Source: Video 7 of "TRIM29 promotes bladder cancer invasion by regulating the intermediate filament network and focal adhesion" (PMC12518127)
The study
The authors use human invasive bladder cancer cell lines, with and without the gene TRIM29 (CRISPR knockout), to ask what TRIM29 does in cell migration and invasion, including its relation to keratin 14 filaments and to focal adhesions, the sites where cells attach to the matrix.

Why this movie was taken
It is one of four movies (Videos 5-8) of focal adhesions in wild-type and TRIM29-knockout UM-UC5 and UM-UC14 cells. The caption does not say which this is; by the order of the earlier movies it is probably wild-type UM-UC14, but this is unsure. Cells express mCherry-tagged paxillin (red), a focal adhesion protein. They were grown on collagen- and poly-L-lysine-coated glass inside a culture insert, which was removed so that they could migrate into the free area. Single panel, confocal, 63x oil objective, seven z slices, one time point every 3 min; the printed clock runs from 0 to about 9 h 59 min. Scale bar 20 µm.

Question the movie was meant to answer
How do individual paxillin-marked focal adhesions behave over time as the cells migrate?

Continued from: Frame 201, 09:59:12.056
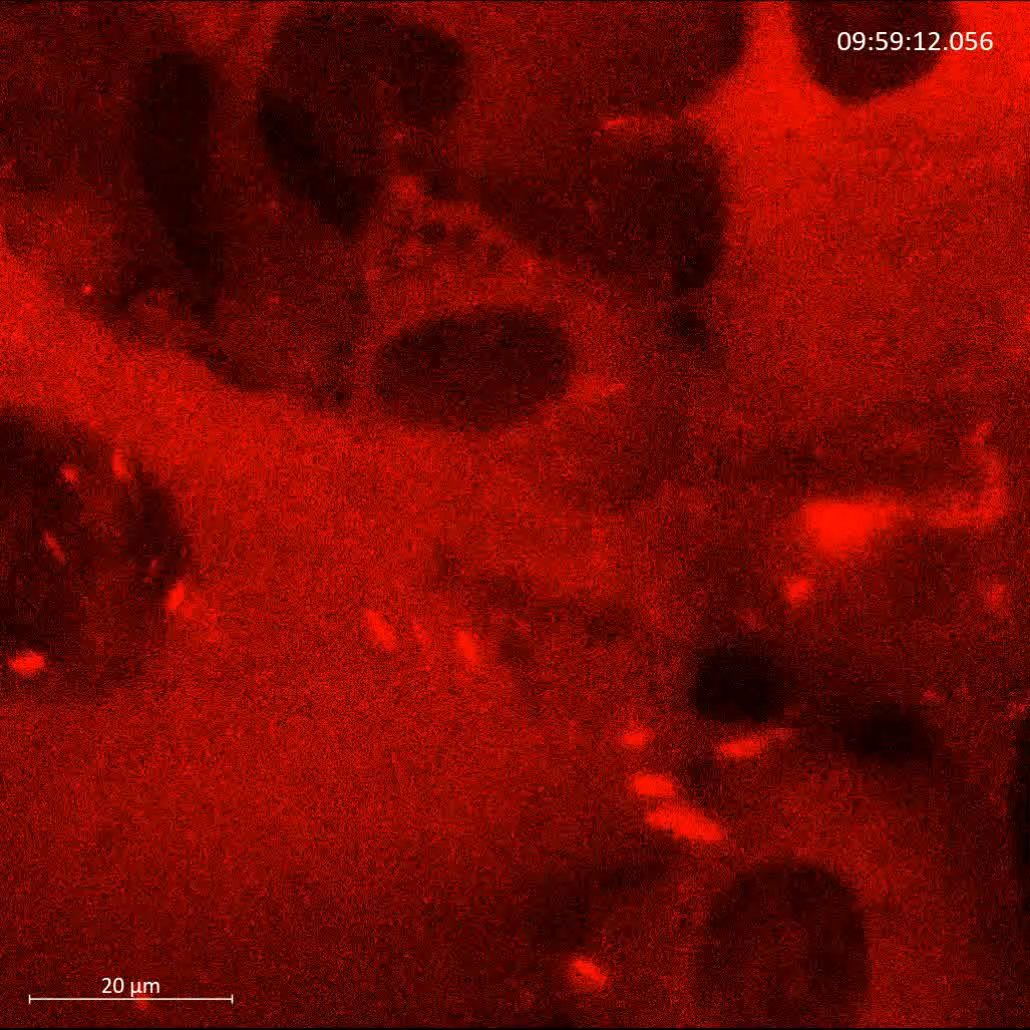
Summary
These bladder cancer cells crawl onto open matrix by coupling protrusion to contraction through paxillin-containing adhesions. In migrating cells generally, adhesions transmit actomyosin pull to the matrix and must later release or slide. At 0 h, the upper cells hold small paxillin sites and rods at a free edge, facing a branched lower cell with few distinct adhesions. The lower cell's arm touches its neighbours and retracts (6 to 21 min); the cell then moves away but repeatedly redirects its protrusions and re-forms contact (to 4 h 48 min). The upper cell advances until about 2 h 24 min, pulls in, then re-extends and passes its grip among successive front rods (3 h 12 min to 4 h 48 min). A neighbour presses against one flank from about 1 h 57 min, backs off from about 3 h 06 min, and from about 5 h 06 min probably the same cell returns and occupies the open space. By 7 h 56 min cells cover most of the field. The upper nucleus travels toward the front while flank adhesions slide inward. From about 8 h 30 min, contraction dominates along several borders, while gaps open and are partly refilled until 9 h 59 min.

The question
The movie answers partly. Adhesions share no single life history. Some lengthen almost in place, such as the 11 µm front rod (from 3 h 45 min), which then disassembles within about 15 min (4 h 35 to 4 h 48 min). Others slide toward the cell centre. The clearest slides about 20 µm from about 3 h 15 to 5 h 50 min, near 8 µm per hour, growing from 4 to 9 µm before shrinking away. Another swells into a plaque while sliding 9 µm (by 2 h 59 min), then splits and largely disperses within about 20 min as the neighbour withdraws (to 3 h 27 min). Border rods shrink by 6 h 29 min; the corner plaque grows while sliding, then splits (8 h 27 to 9 h 59 min). Lifetimes thus range from minutes to over 2.5 h. Three-minute sampling, crowding, uncertain ownership and moving edges leave many identities and exact lifetimes uncertain. One movie of unconfirmed genotype cannot show TRIM29's effect.

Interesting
First, sliding is separable from growth or loss: sliding adhesions may enlarge, shrink or split. In other cells, a local burst of contractility makes an adhesion slide and dissolve within about 10 min (PMC11217342), yet here one slides and grows for over 2 h. It might be turning into a fibrillar adhesion, or its matrix grip and paxillin recruitment may be controlled separately. I am fairly sure of the movement, not the mechanism; image tensin and active α5β1 integrin, with traction-force imaging, paxillin photobleaching and graded myosin inhibition.

Second, the upper nucleus passes over nearly fixed adhesions (7 h 56 min), which enlarge by 8 h 26 min, then shift with it and fray by 9 h 08 min. Companion Video 8 also shows rods beneath a nucleus, so this is not peculiar to one cell. Nuclear-linked stress fibres might load them. I am unsure of the cause; image actin and nuclear envelope, and disrupt LINC complexes, which connect nucleus to cytoskeleton.

Third, the lower cell redirects several times and translocates with few bright adhesions, so small contacts or tethers to its neighbour may suffice. Low expression or height above the focal plane could instead hide adhesions, so confidence is low. Use TIRF with endogenous paxillin, integrin blocking, and laser-cut tethers to see whether its direction changes.

